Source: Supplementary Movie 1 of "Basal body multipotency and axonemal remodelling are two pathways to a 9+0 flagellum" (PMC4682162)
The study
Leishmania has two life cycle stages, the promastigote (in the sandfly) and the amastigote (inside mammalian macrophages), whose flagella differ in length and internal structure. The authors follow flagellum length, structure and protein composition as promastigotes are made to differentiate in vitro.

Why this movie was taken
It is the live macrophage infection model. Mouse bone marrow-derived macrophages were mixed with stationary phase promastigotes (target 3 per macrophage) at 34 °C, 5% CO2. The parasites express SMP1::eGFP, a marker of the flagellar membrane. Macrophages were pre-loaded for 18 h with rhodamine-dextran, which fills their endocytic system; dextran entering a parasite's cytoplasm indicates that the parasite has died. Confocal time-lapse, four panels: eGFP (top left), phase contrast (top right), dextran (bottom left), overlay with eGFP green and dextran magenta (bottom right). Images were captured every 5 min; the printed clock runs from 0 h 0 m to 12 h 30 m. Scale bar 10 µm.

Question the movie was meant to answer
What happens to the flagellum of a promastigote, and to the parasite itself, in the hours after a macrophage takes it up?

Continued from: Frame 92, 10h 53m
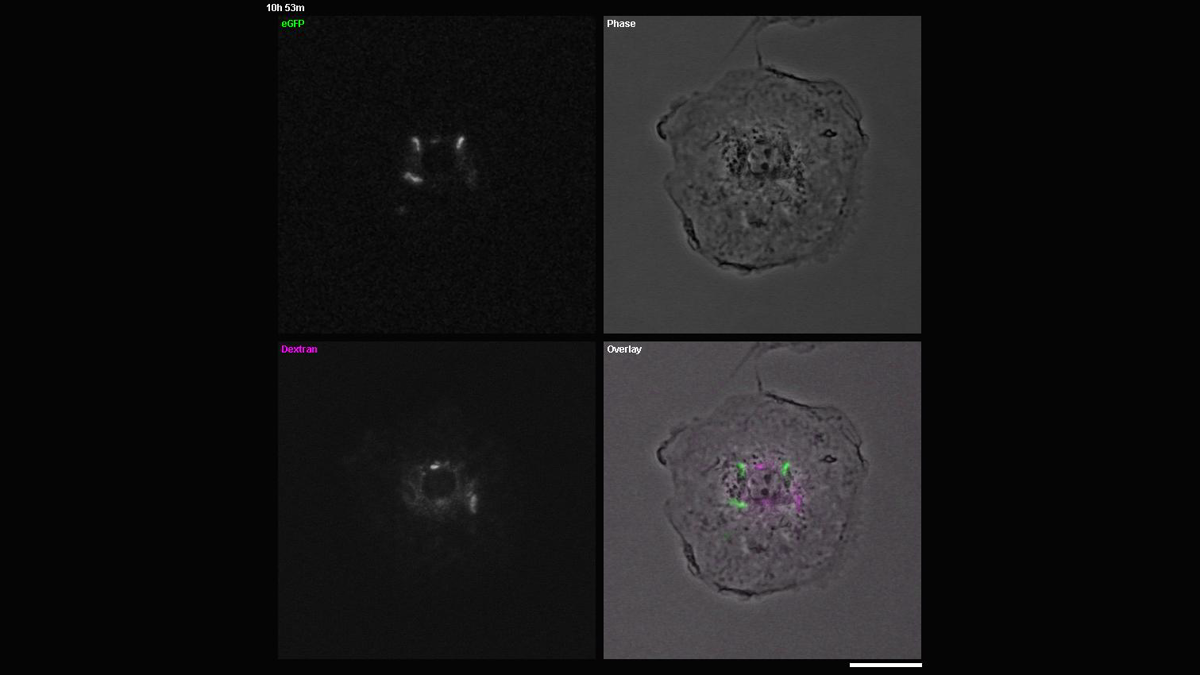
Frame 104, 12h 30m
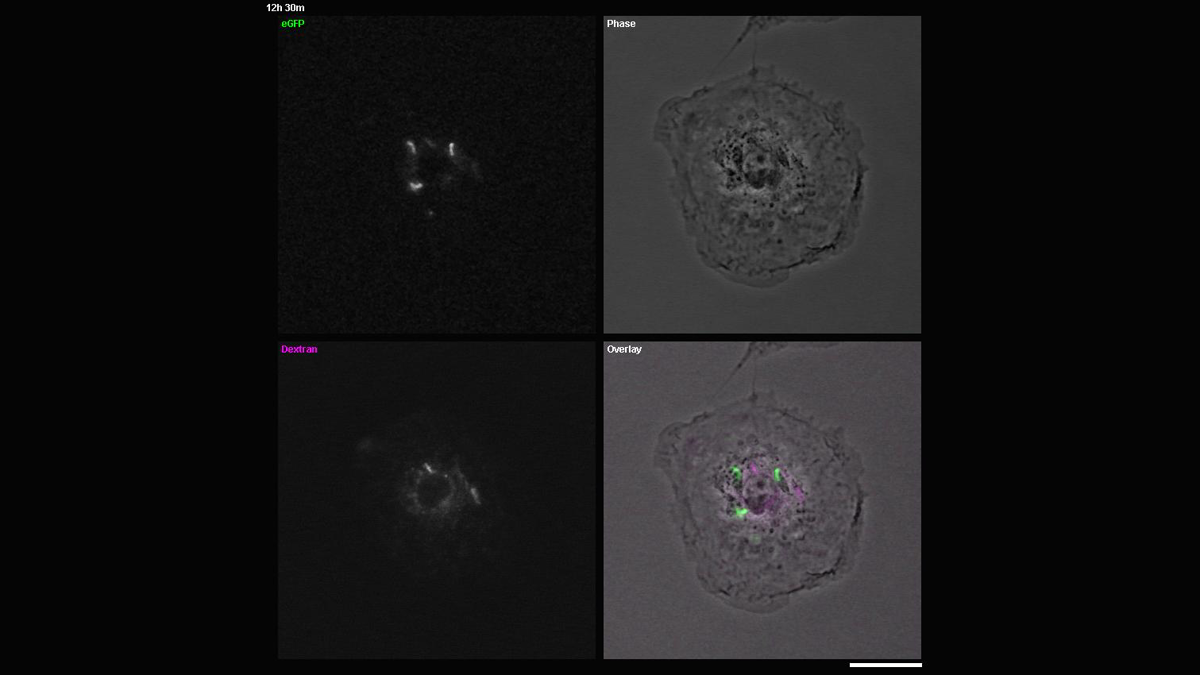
Over the last hours the infection stays stable: three parasites survive beside the nucleus with short flagella, and the macrophage has not eliminated them by 12 h 30 min. Their phase-dark bodies still exclude dextran, and no division is visible. All three SMP1 lines now measure about 2 µm. The newcomer's was about 7.5 µm at 6 h 2 min and one older flagellum was about 6 µm soon after uptake; the third showed only about 3 µm from the start. The first two have not opened out again, which favours gradual shortening over chance tilt, as expected early in amastigote differentiation, though hidden folding remains possible. The newcomer's SMP1 side spot separates again from 11 h 1 min to 11 h 17 min, then is lost in the line, so it could be a bent tip or a small detached piece. SMP1 marks only membrane, so axoneme disassembly is inferred.

The dead parasites change slowly: the second remains a thin, dimming dextran spindle, and the first remnant becomes a short streak.

The compact SMP1 particle is gone from its earlier place at 11 h 25 min, when a spot appears about 5 µm away nearer the nucleus; by 12 h 14 min the spot has moved about 4–5 µm outward. If this is the same particle, it is mobile and was not simply being degraded; two-way motor transport of an endosome is a reasonable guess. The macrophage keeps ruffling along its margin, so it remains active.

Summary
A macrophage engulfs *Leishmania* promastigotes, moves them to its nucleus and exposes them to lysosomal contents, which some parasites survive. One parasite was inside almost from the start, with a flagellum of about 6.5 µm at 6 min; its flagellar SMP1 faded by 33 min as dextran entered its body, which was fully filled by 39 min. Two more were taken up by 13–19 min and a third was seen inside at 33 min, all dextran-free at 1 h 26 min. A newcomer lay across the macrophage's edge at 2 h 33 min and reached the nucleus by 3 h 55 min. A second parasite probably died from about 3 h 0 min, with dextran filling its body by 3 h 28 min and its flagellar SMP1 fading over the same time. Both dead bodies then shrank, and the first fragmented, consistent with digestion, but remnants persisted at 12 h 30 min. Three parasites stayed beside the nucleus, dextran-free and undivided, their flagella ending near 2 µm. The macrophage's large clear vacuoles, probably macropinosomes, shrank in the first hour and then came and went in bursts, while its margin kept ruffling.

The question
The movie answers this partly. Parasite fate is fairly clear: of five followed, two probably died (33–39 min; 3 h 0–3 h 28 min), and three still excluded dextran at 12 h 30 min. Flagella met two fates. In the dying parasites, flagellar SMP1 vanished within about half an hour as dextran entered, leaving a thin dextran line on the flagellum's course. In survivors it persisted but became shorter: one fell from about 6 µm at 52 min to 3 µm at 2 h 53 min, then to 2 µm; the newcomer's still opened to about 7.5 µm at 6 h 2 min, then to 5 µm at 7 h 31 min and 2–2.5 µm after 10 h 53 min; the third only went from about 3 to 2 µm. Gradual shortening, at different times in different parasites, is likely, without obvious wholesale shedding. Folding and tilt in one plane confuse individual lengths, as the newcomer showed. SMP1 reports membrane, so axoneme disassembly is unproven, and one macrophage cannot establish survival rates or completed differentiation.

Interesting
First, parasites in one macrophage met different fates, so differences between host cells cannot be the whole explanation. Stationary cultures mix developmental stages, and only some parasites may be pre-adapted. Confidence is high for differing fates, low for cause. Purified metacyclics, or a metacyclic reporter, would test this.

Second, an SMP1 particle lay outside the macrophage at 8 h 32 min, and a matching one was inside at 8 h 40 min, moved inward and stalled; a similar spot was mobile near the nucleus from 11 h 25 min. A smaller speck sat beside the parasites from about 33 min until at least 5 h. These could be shed flagellar membrane, the first taken up by the host. Confidence is moderate for uptake, since a faint spot was already present inside, and low on origin. Volumetric imaging with Rab5 or LAMP1 and an axonemal marker would help.

Third, phase-dark granules were discrete around the macrophage nucleus by 4 h 23 min and conspicuous by 9 h 10 min, after the large vacuoles had declined. They could be lysosomes or lipid droplets, responding to infection or imaging stress. Confidence is moderate for the change, low for identity. LysoTracker, a lipid dye and uninfected controls imaged identically would distinguish these.

